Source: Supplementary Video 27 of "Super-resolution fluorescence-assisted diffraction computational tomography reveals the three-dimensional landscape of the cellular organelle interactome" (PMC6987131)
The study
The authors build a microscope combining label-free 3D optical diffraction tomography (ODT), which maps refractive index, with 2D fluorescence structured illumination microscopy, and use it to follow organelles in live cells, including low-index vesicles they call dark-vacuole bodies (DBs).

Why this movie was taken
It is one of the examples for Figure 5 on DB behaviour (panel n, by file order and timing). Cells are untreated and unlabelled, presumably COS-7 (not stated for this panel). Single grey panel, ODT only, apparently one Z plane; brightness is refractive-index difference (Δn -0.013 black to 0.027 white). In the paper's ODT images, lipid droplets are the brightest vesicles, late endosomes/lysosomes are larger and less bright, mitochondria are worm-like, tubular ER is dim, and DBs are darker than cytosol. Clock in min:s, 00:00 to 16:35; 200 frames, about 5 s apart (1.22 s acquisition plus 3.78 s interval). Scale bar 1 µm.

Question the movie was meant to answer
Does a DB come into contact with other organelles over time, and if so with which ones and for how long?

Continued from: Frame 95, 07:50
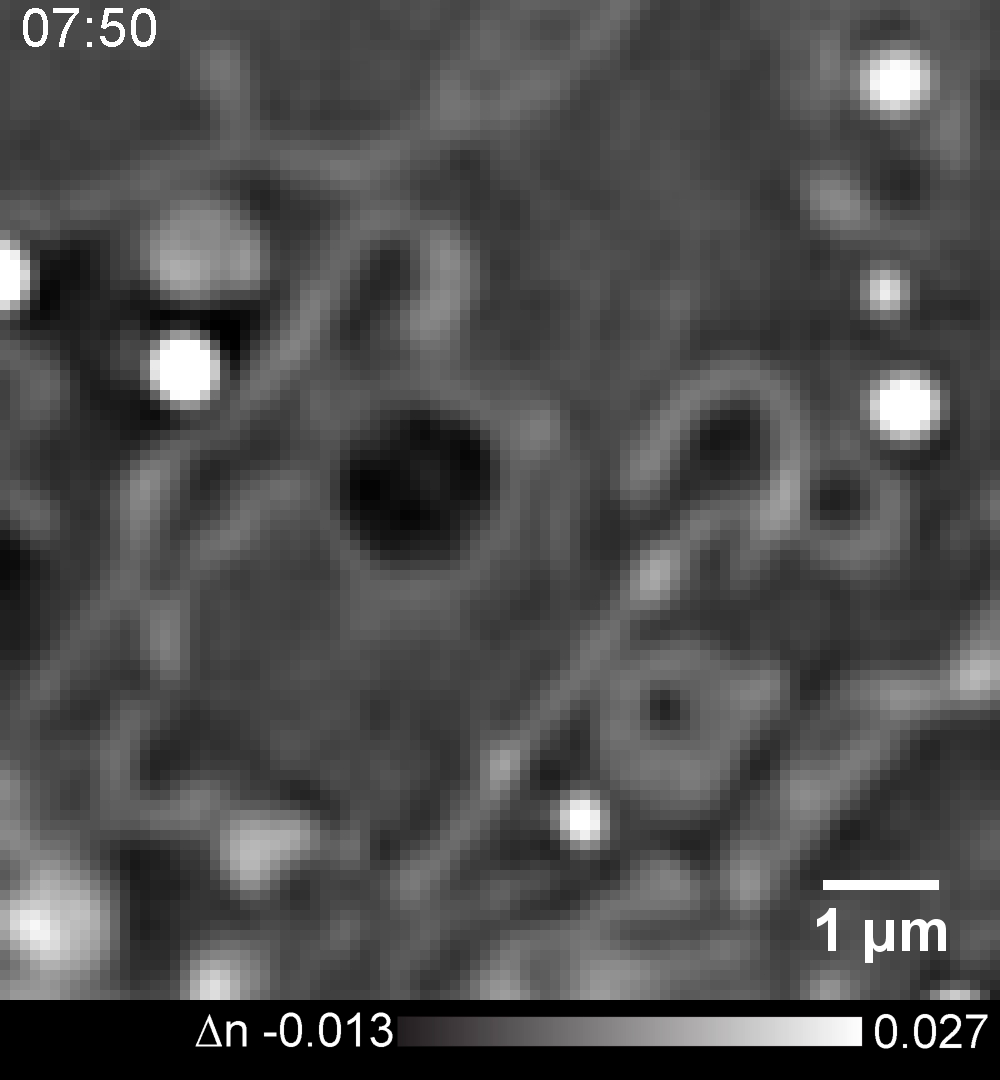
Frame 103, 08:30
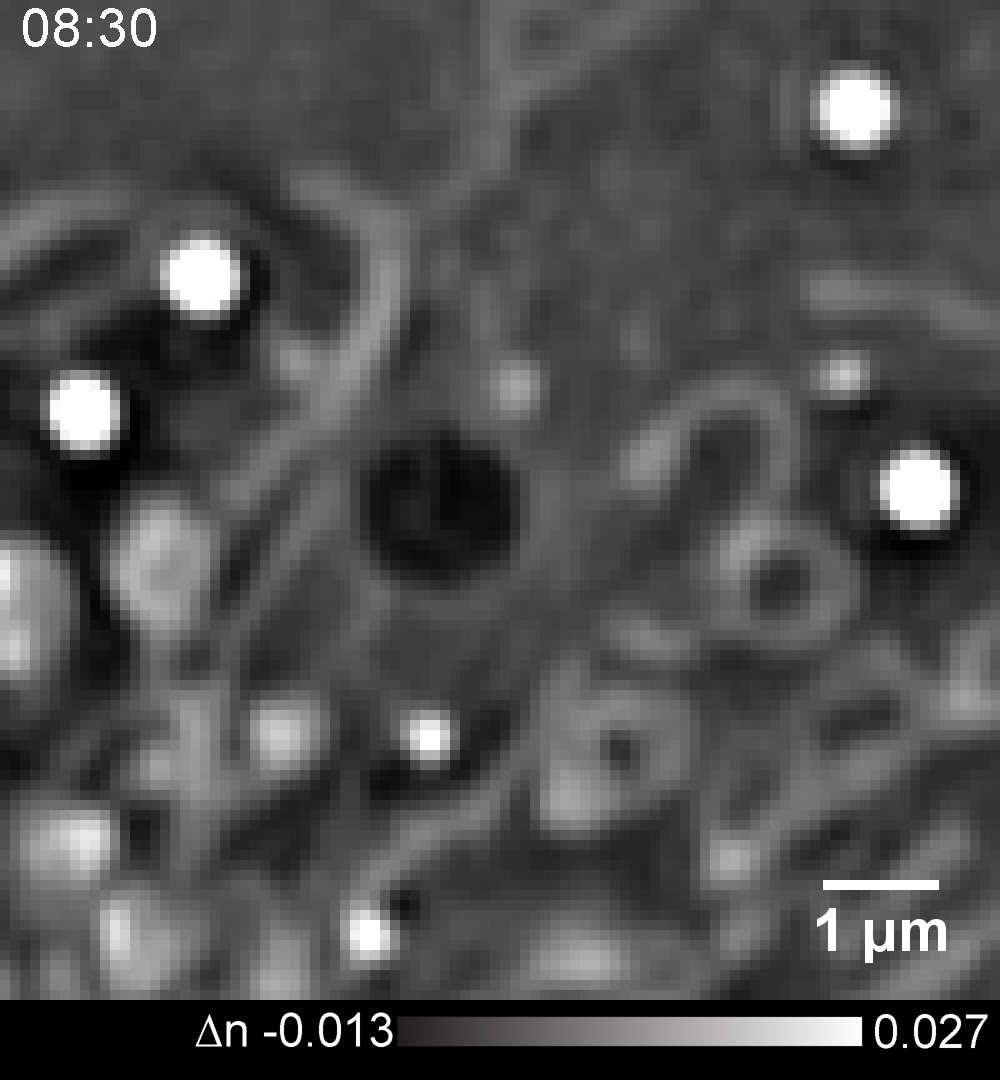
The DB now stays nearly still, shifting only about 0.3 µm overall, and a mitochondrial tip becomes its closest partner. The tip extends to the DB's left edge by 07:55 and stays against or very near it through 08:25, about 30 s, although the mitochondrion behind it bends. By 08:30 the strand has swung up to run close along the upper left. Holding position while its shaft moves would fit a transient tether, but a resting DB in crowded cytoplasm could look the same. After the earlier gaps, this still favours renewed encounters over a fixed junction.

The small dense body at the upper right, which I suggested might begin a contact, instead backs off to roughly 0.7 µm from the rim by 08:05, then returns to about 0.3 µm by 08:30.

A lysosome-like body lingers beside the droplets until 08:15, then one, probably the same, appears about 2 µm away by 08:30, suiting motor transport. A small droplet approaches to about 1 µm below the DB, but none touches it. The DB keeps its size, so fusion remains unsupported.

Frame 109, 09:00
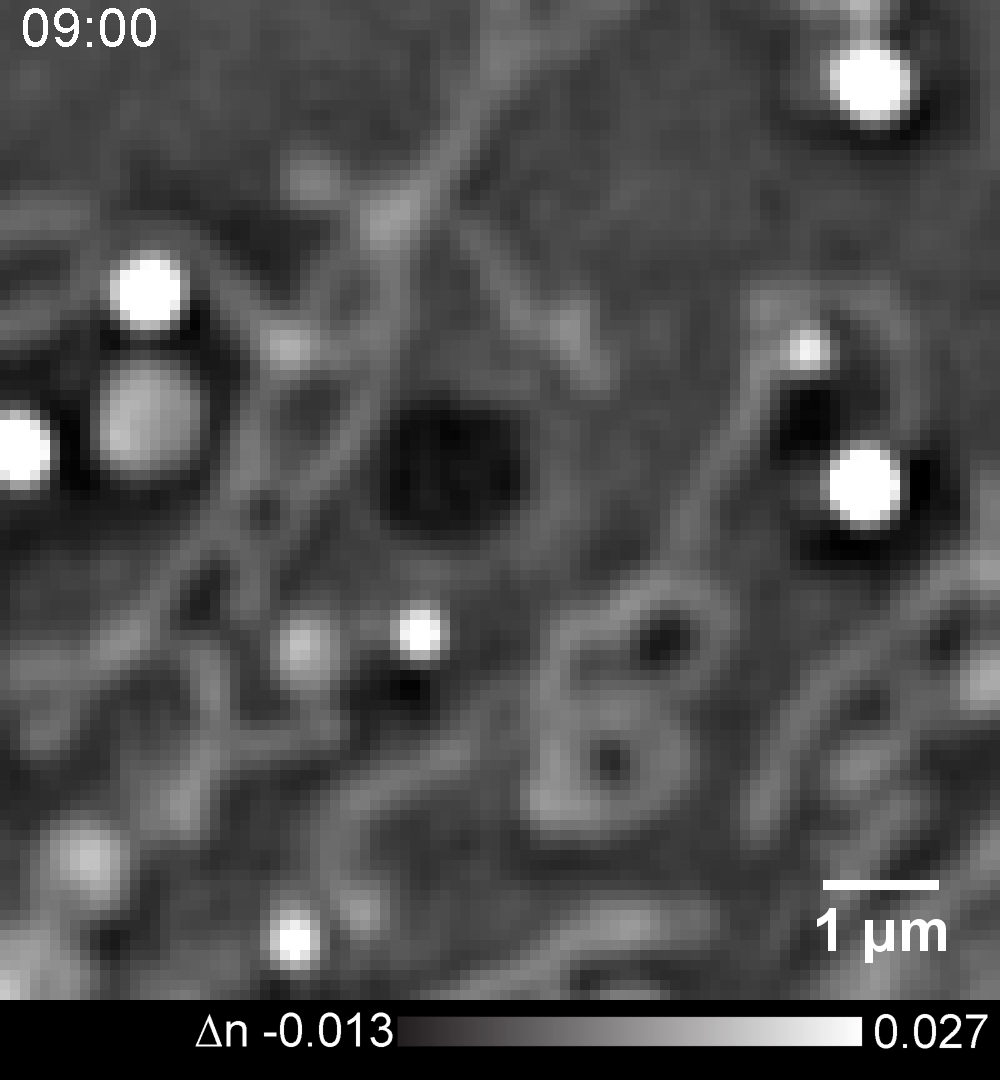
The DB keeps a mitochondrial strand close along its left side while it moves. It drifts about 0.9 µm up and right by 08:55, then returns about 0.6 µm in one step, again suiting motor pulling or cytoskeletal drag. The strand stays against or within a few tenths of a micron of the left rim in each view through 08:55, so mitochondrial company has lasted about a minute since 07:55; by 09:00 the gap is wider. A loose tether or simple crowding could explain this. The small dense body at the upper right also follows the outward drift, staying about 0.5 µm from the rim, so shared drag is likelier than direct attachment. By 09:00 it looks like the swollen end of a thin strand, perhaps a mitochondrion, which weakens my earlier idea of a free vesicle.

Mitochondria at the upper left remodel into a ladder-like network. The small droplet below ends about 0.6 µm away, closer than before but not touching. Elsewhere, a hooked mitochondrion straightens around 08:45 and its tip reaches a small droplet, while a lysosome-like body rejoins two large droplets by 08:35. The DB looks slightly smaller at 09:00, possibly a focal shift, with no sign of fusion.

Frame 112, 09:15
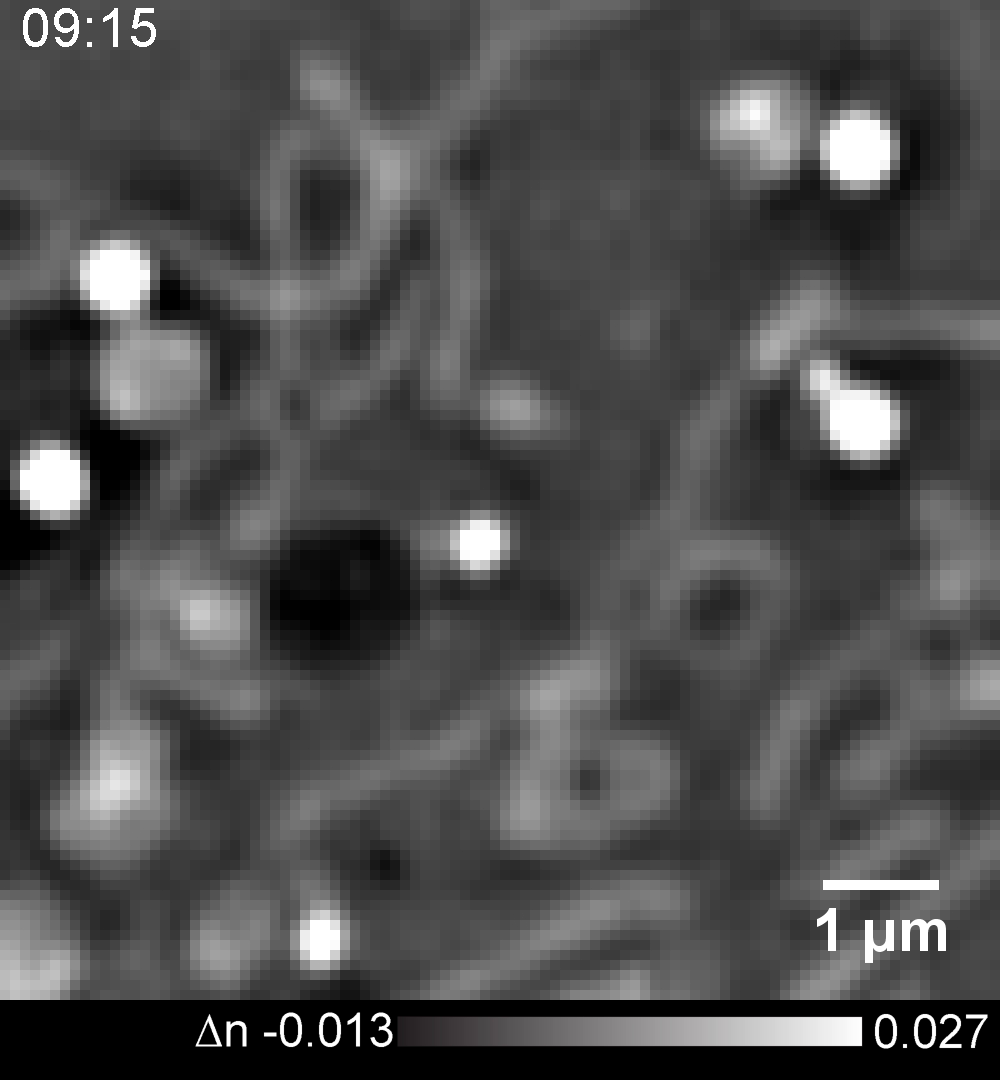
The DB makes its first close encounter with a lipid droplet and regains a lysosome-like partner as it travels about 1.5 µm down and left, fastest in the first 5 s. By 09:05 its lower-right rim meets the small droplet, with no clear gap. The droplet then swings round the right side, and the gap reopens to about 0.3 µm by 09:15. So brief a touch suits a passing encounter, although a short-lived tether is possible. On the left, the lysosome-like body closes in and lies against or very near the rim by 09:15, while a mitochondrial end sits close to the upper left.

The dense swelling at the upper right separates from its strand by 09:05 and is left behind as the DB departs. This could be mitochondrial fission, or a separate body that had only overlapped the strand.

Elsewhere, the small droplet at the once-hooked mitochondrion meets a larger one without visible coalescence. The DB is again about 1.4 µm wide and darker, so its smaller look at 09:00 was probably focal, and fusion remains unsupported.

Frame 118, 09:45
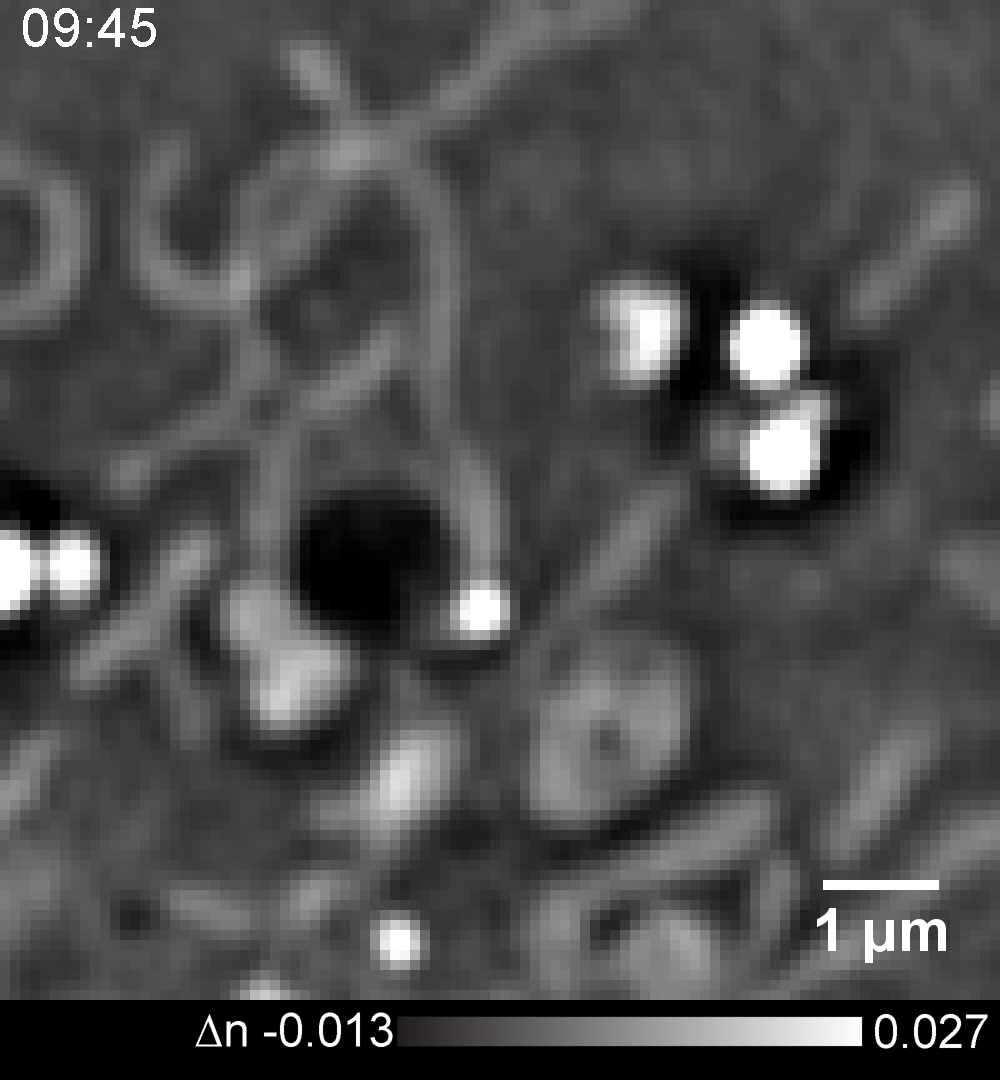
The DB finishes this interval close to three organelle types: mitochondria, a lysosome-like body and the small lipid droplet. It drifts about 0.5 µm down and left by 09:30, then returns roughly 0.9 µm up and right, fastest between 09:35 and 09:40, again suiting motor pulling or cytoskeletal drag. The upper-left mitochondrial end stays against or very near the rim through this reversal, which revives the loose-tether idea, though shared drag could do the same.

The droplet's gap widens to about 0.6 µm, then narrows to 0.1–0.2 µm by 09:45, so its earlier touch now looks like one of repeated approaches. Meanwhile, a second mitochondrion's tip advances to the droplet by 09:40 and follows it down the DB's right side, suggesting droplet–mitochondrion attachment.

The left-hand lysosome-like body fades while a denser one reaches the lower-left rim by 09:40; at 09:45 it looks two-lobed, either two bodies or one elongating. A large droplet apparently reverses about 2.7 µm within 5 s to join others without coalescing. The DB keeps its size, with no sign of fusion.

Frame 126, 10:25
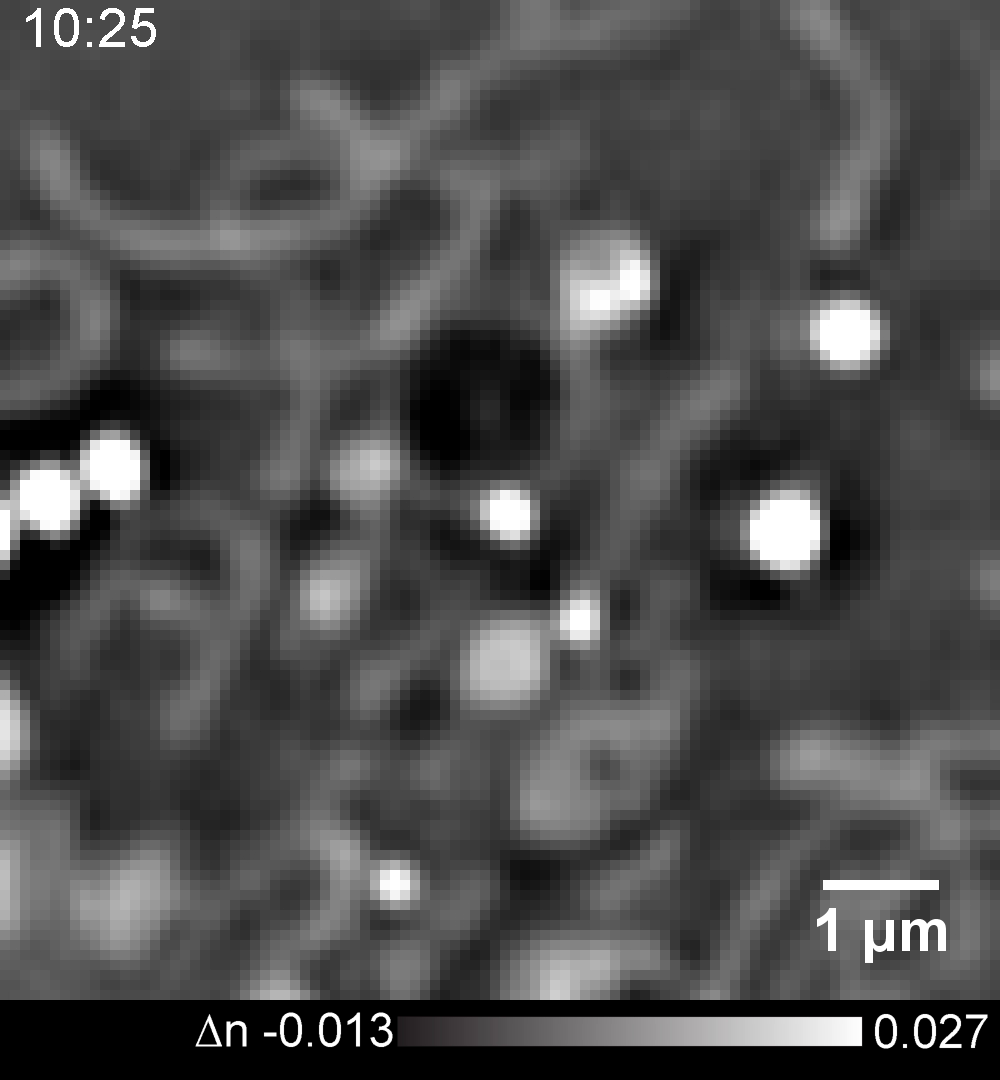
The DB now travels with two neighbours, giving the first sustained droplet association. It moves about 1.7 µm up and right, fastest between 10:05 and 10:10, while the small lipid droplet swings from its right side to its underside by 09:50. The droplet then remains 0.8–1.0 µm from it, centre to centre, leaving at most a narrow gap, and the association has lasted about 40 s since 09:45. The two-lobed body resolves into two lysosome-like bodies by 09:55. The upper one holds 1.0–1.1 µm from the DB's centre through 10:25. A loose tether could explain both, but droplets farther left also shift up and right, so shared drag remains plausible.

The droplet leaves the mitochondrial tip while that strand wraps the DB's right side until 10:05, weakening my earlier droplet–mitochondrion attachment idea. A larger, unevenly dense lysosome-like body leaves the right-hand droplets, touches or nearly touches the DB at 10:10, then sits about 0.4 µm away by 10:20. These encounters leave the DB round and nearly unchanged in size, so fusion remains unsupported.

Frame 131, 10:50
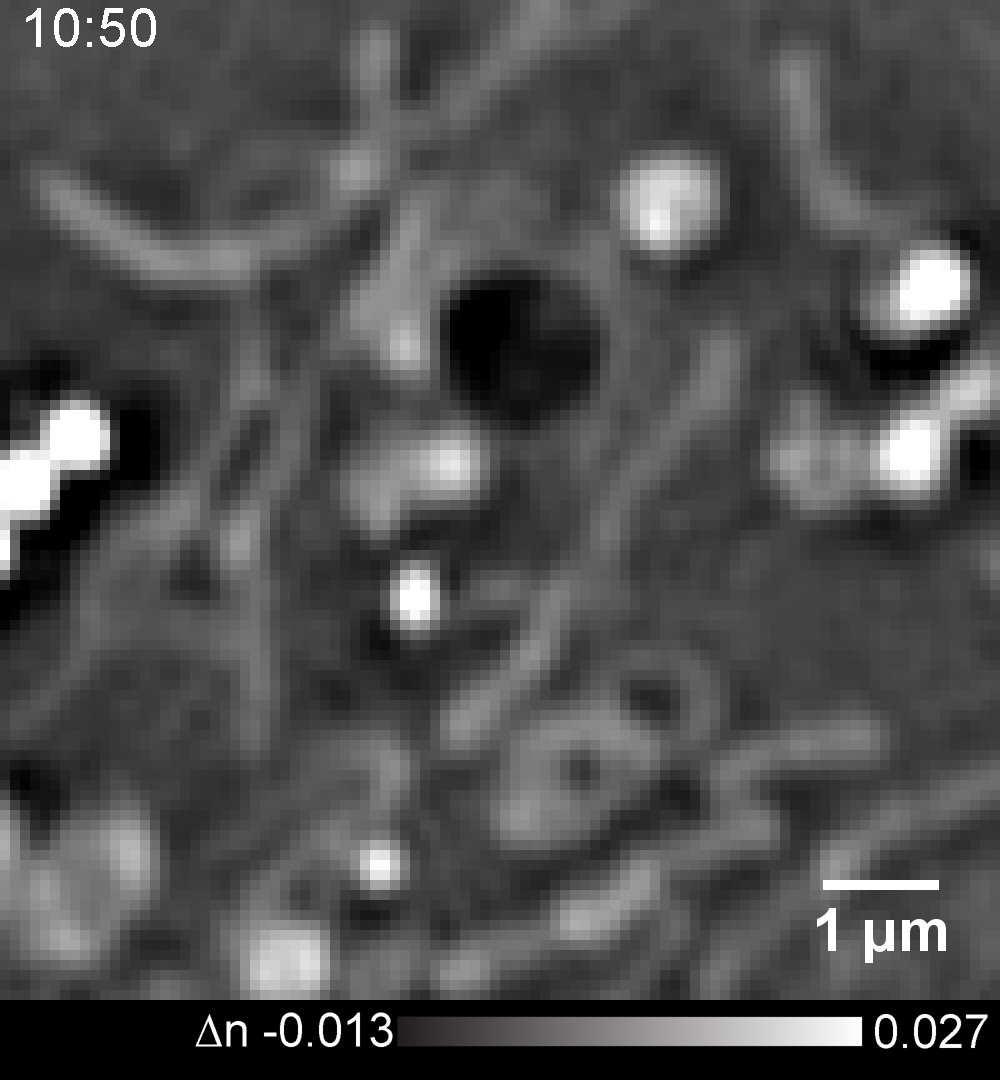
The DB loses its droplet partner but keeps lysosome-like company, so the two associations separate. As it drifts about 0.5 µm up and right, the small lipid droplet drops away within the first 5 s, comes only partly back, and ends about 1.5 µm from the rim; the sustained droplet association I noted at 10:25 was therefore temporary. The upper lysosome-like body follows, staying 1.0–1.2 µm centre to centre and so lasting about 55 s since 09:55, which favours a loose tether, although shared drag remains possible. It overlaps its neighbour from 10:35, but two lobes reappear by 10:50, so fusion between them is unsupported.

A mitochondrion arches over the DB and down its right side from 10:30, then fades by 10:50, when a dense mitochondrial end sits close to its left. The unevenly dense body jumps about 1.2 µm away by 10:30.

Elsewhere, another lysosome-like body and a tiny droplet travel about 2 µm together in 10 s, suggesting motor-driven co-transport, then separate. The DB stays round, with no sign of fusion.

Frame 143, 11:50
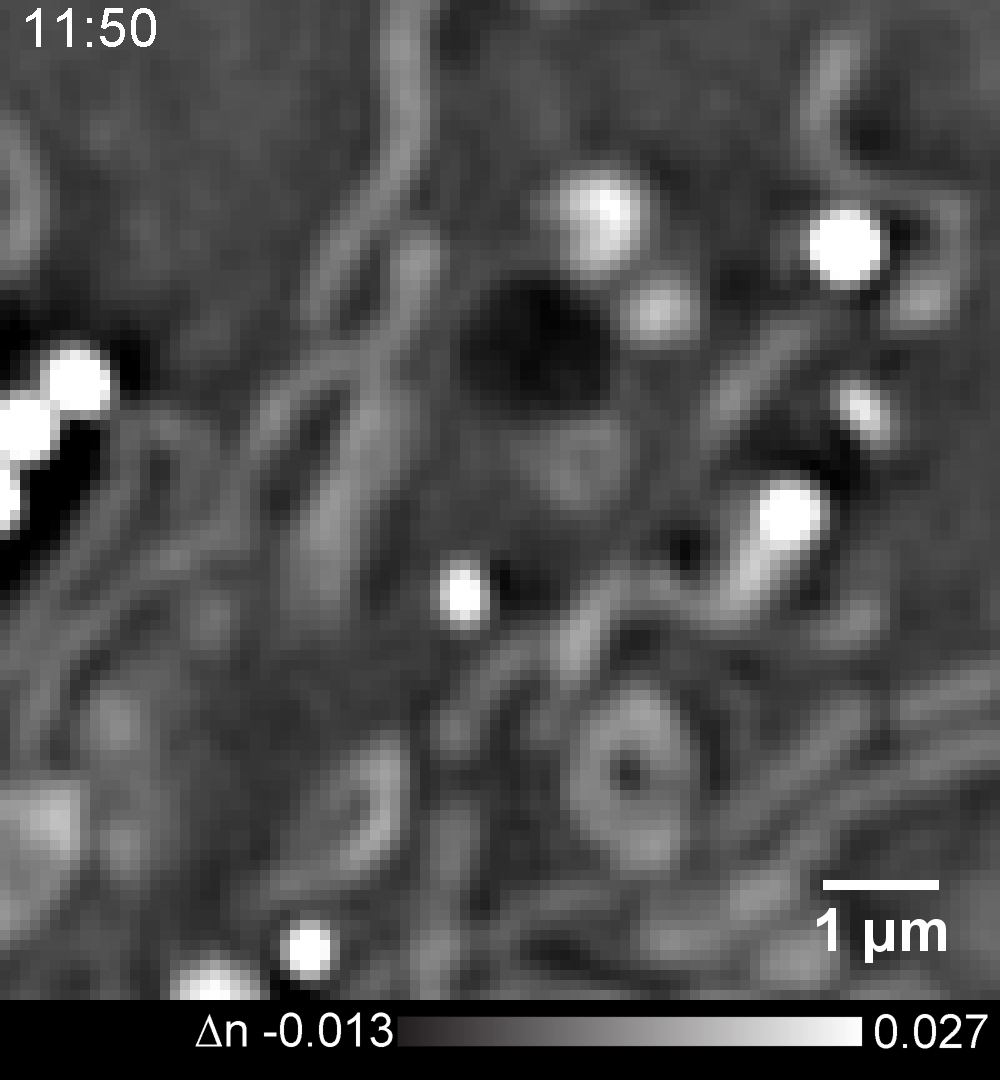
The DB strengthens its lysosome-like company and ends with three such bodies around it, while lipid droplets stay away. It drifts about 0.8 µm up and right by 11:40, then steps back about 0.6 µm by 11:50. The dense body beneath it stays 1.0–1.2 µm from its centre through 11:20, about 85 s since 09:55, and a gap opens at 11:25. By 11:30 a paler body lies below and a dense one at the lower right, which slides about 60° round to the upper right by 11:50 without leaving the rim. It may be the old partner rolling round or a replacement; either fits a loose, mobile tether better than a fixed junction. The unevenly dense body returns too, nearly touching the top by 11:50 after moving the same way as the DB's last step, though shared drag could do this.

A large droplet runs about 2 µm in 10 s, then partly reverses, probably motor-driven. It meets and parts from a tiny droplet without visible coalescence. The upper-left mitochondria back off to about half a micron, arguing against a lasting tether. The DB's lumen is now clearly paler than at the start and its profile slightly narrower, while mitochondria and droplets keep their contrast; it may be shifting out of this plane or changing content. It stays round, with no sign of fusion.

